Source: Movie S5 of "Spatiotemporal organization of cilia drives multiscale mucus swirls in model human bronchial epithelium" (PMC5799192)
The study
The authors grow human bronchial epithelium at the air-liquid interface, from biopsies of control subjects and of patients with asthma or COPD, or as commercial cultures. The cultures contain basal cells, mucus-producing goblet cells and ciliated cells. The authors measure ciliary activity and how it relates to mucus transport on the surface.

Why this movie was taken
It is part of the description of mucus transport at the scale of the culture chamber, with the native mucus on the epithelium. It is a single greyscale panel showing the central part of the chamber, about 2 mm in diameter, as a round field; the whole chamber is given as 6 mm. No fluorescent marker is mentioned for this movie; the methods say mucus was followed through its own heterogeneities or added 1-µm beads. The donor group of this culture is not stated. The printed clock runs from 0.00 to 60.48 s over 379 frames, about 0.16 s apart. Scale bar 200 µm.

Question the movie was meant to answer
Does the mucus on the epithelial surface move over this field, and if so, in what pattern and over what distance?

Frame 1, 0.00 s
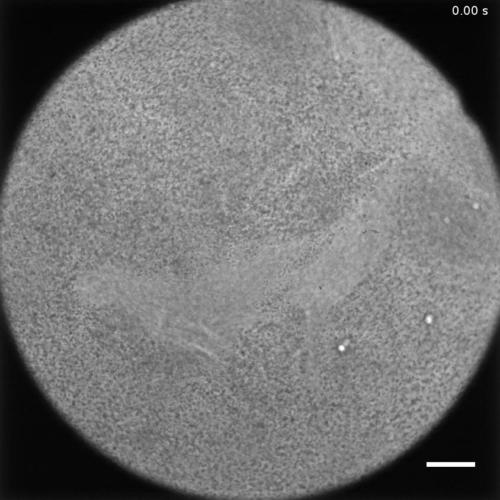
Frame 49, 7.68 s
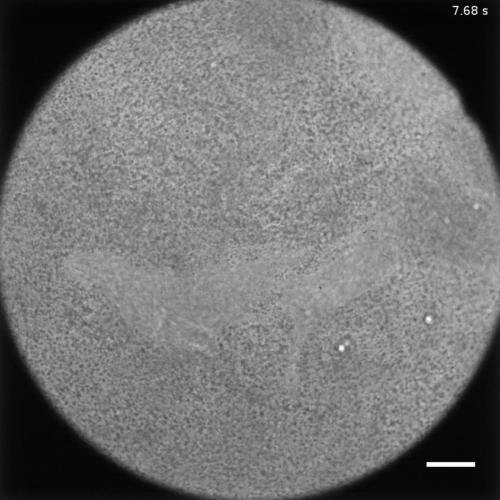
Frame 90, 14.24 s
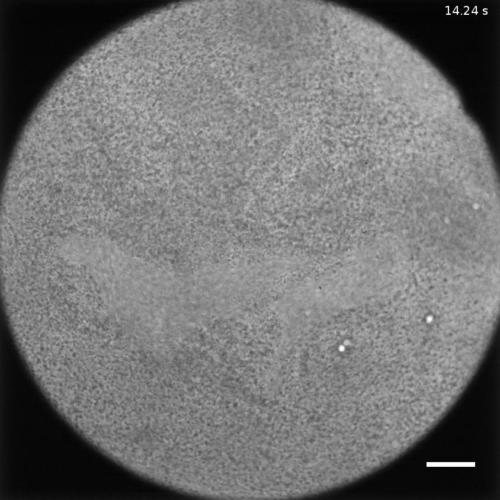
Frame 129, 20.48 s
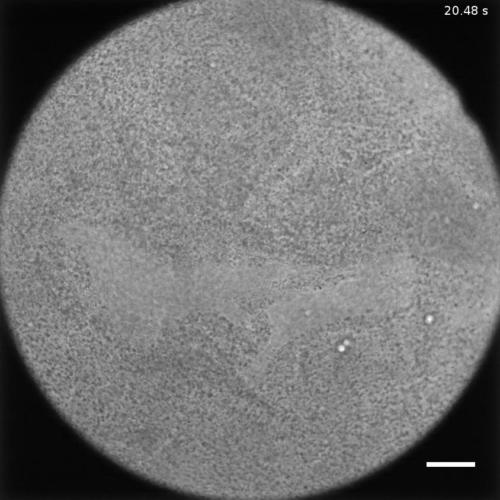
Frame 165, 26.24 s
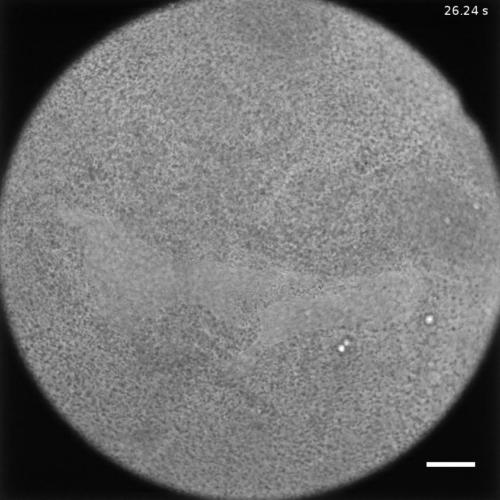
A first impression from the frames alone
The band has hardly been wound up, although the vortex shears it within one minute. Seen: the smooth band starts as a broad bent bar across the turning centre and is still a bar after about 75° of rotation. Parts of it turn unequally: the hanging strand swings roughly 100° against about 75° for the arms, and local rates differ between sectors. Established: steady differential rotation winds a bar into a spiral over a few turns. Inference: if this shear persisted, one five-minute turn would add winding of the order of 100°, so a nearly unwound bar is unexpected in an old vortex. Either the band or the rotation is only minutes old (fresh secretion, or mucus redistributed by handling), or the deformation is undone within each turn by elastic recoil or non-circular orbits. The movie could therefore bear on mucus age or elastic memory, not only on transport.

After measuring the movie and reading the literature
Turning mucus is stretched, yet barely winds up
In one filmed sheet of airway mucus, parts speed up and slow down as they travel along oval paths, but the measured flow implies that inner and outer parts need about the same time per turn (near 4.8 minutes), so a stripe of mucus can stay nearly straight without being fresh.

A smooth stripe of native mucus crosses the centre of a slowly turning sheet on cultured human bronchial epithelium. The first reader saw that its parts turn unequally, yet it is still a bar, and reasoned that such shear should soon wind it up, so the mucus might be young or elastic.

First the limits. Only one movie of this kind exists, and it covers about one fifth of a turn. What happens over a whole turn is calculated from the averaged flow, while the centre shifted and the turn shortened from about 302 to 267 s.

The observation holds. Arms turn 55-67°, the hanging strand 105°. Measured flow predicts later images better than the best rigid rotation in 5 of 6 intervals; over the whole minute both fail.

The expected winding of about 100° per turn is not supported. Turning differs mainly between directions, not radii. Mucus travels on oval paths, sweeping round at 1.4-2.3°/s where they run close to the centre and 0.9°/s at the long ends. The strand was crossing the fast side while the arms were mostly in slower ones. Permanent winding depends on the time for a whole turn, and that is 288-292 s from 60 to 760 um. Estimates of winding range from 0-2 ± 5° (smooth fit) through 24 ± 8° (local fit) to about 40° (least smooth fit, and one of three windows). I claim 0-40°. Patches would be stretched 1.4-1.6-fold in a quarter turn and nearly restored by half a turn. This is the reader's own alternative of non-circular orbits. Neither fresh mucus nor recoil is needed, and neither is excluded.

Comparison: both mucus swirls in S3 have nearly equal turn times inside, slower at the edge. In S4, washed with DTT and seeded with beads in PBS, three closed orbits lengthen from about 19 to 36 s outwards, so equal turn times are not guaranteed above cilia. With one washed movie and a different fluid, the cause is untested.

The paper already reports constant angular velocity, 'like a rigid body', lasting over a day (Fig. S3). That alone predicts an unwound stripe. It does not discuss oval, non-rigid motion, and 'not radially sheared' does not describe this movie fully, although Fig. 3C shows oval trails. What is left as new is modest: in one swirl, near-equal turn times without rigid motion. Filming several turns would settle it.

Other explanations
1) Fresh band or recently started swirl: not excluded; about 15% as the needed reason. It is not required, but at 40° per turn a bar would visibly bend after several turns, so band age stays unknown. 2) Elastic recoil or cohesion contributes: about 25%, not exclusive; no stress was measured and flow geometry alone can reverse the strain. 3) Lasting winding of about 100° per turn: about 5%; every estimate above is lower. 4) Exactly rigid rotation plus tracking error: <3%; twofold sector differences in the mean flow and 5 of 6 image tests, though the whole-minute test separates nothing. 5) Tilt or pixel stretch making circles look oval: <3%, inference; about 46° tilt needed and the field is round. 6) Spiral arms outside the 2-mm field: cannot be tested in a 6-mm chamber.

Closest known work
Nearest, opened: PMC5799192 (source). Same: constant average angular velocity, which predicts little winding. Left as new: in S5 turning is not rigid; rates vary about twofold around oval orbits while turn times stay nearly equal. PMC4975472 (passages opened): axisymmetric mucus swirl model, velocity about linear in radius; circular by construction. PMC7242329 (passages opened): swirl-forming cilia model; passages seen do not treat winding or turn times. PMC509095 (Matsui 1998): not readable; cited by the source for a rigid rotating disc. PMC9060506: listing only, recoil of elastic mucus strands in CF pigs, different setting. Searches 22, 23, 29-31, 33 showed no report of oval equal-period mucus swirls.

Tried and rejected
Texture-smoothness matching failed because static texture dominates (0.30 advected, 0.35 rigid, 0.55 no motion); brightness matching replaced it, but failed over the whole minute. S4 grid correlation gave 33-59 s, contradicted by a directly tracked clump (16.8 s at r 66-107 px). Ring medians for S4 rise from about 17 to 82 s, but ring medians mislead on oval orbits, so I integrated orbits: only 3 of 7 closed inside the frame; the outer 4 left the frame or did not finish and are not used. Degree-9 fits are unstable near the S5 centre. A check crashed after measuring the bar.

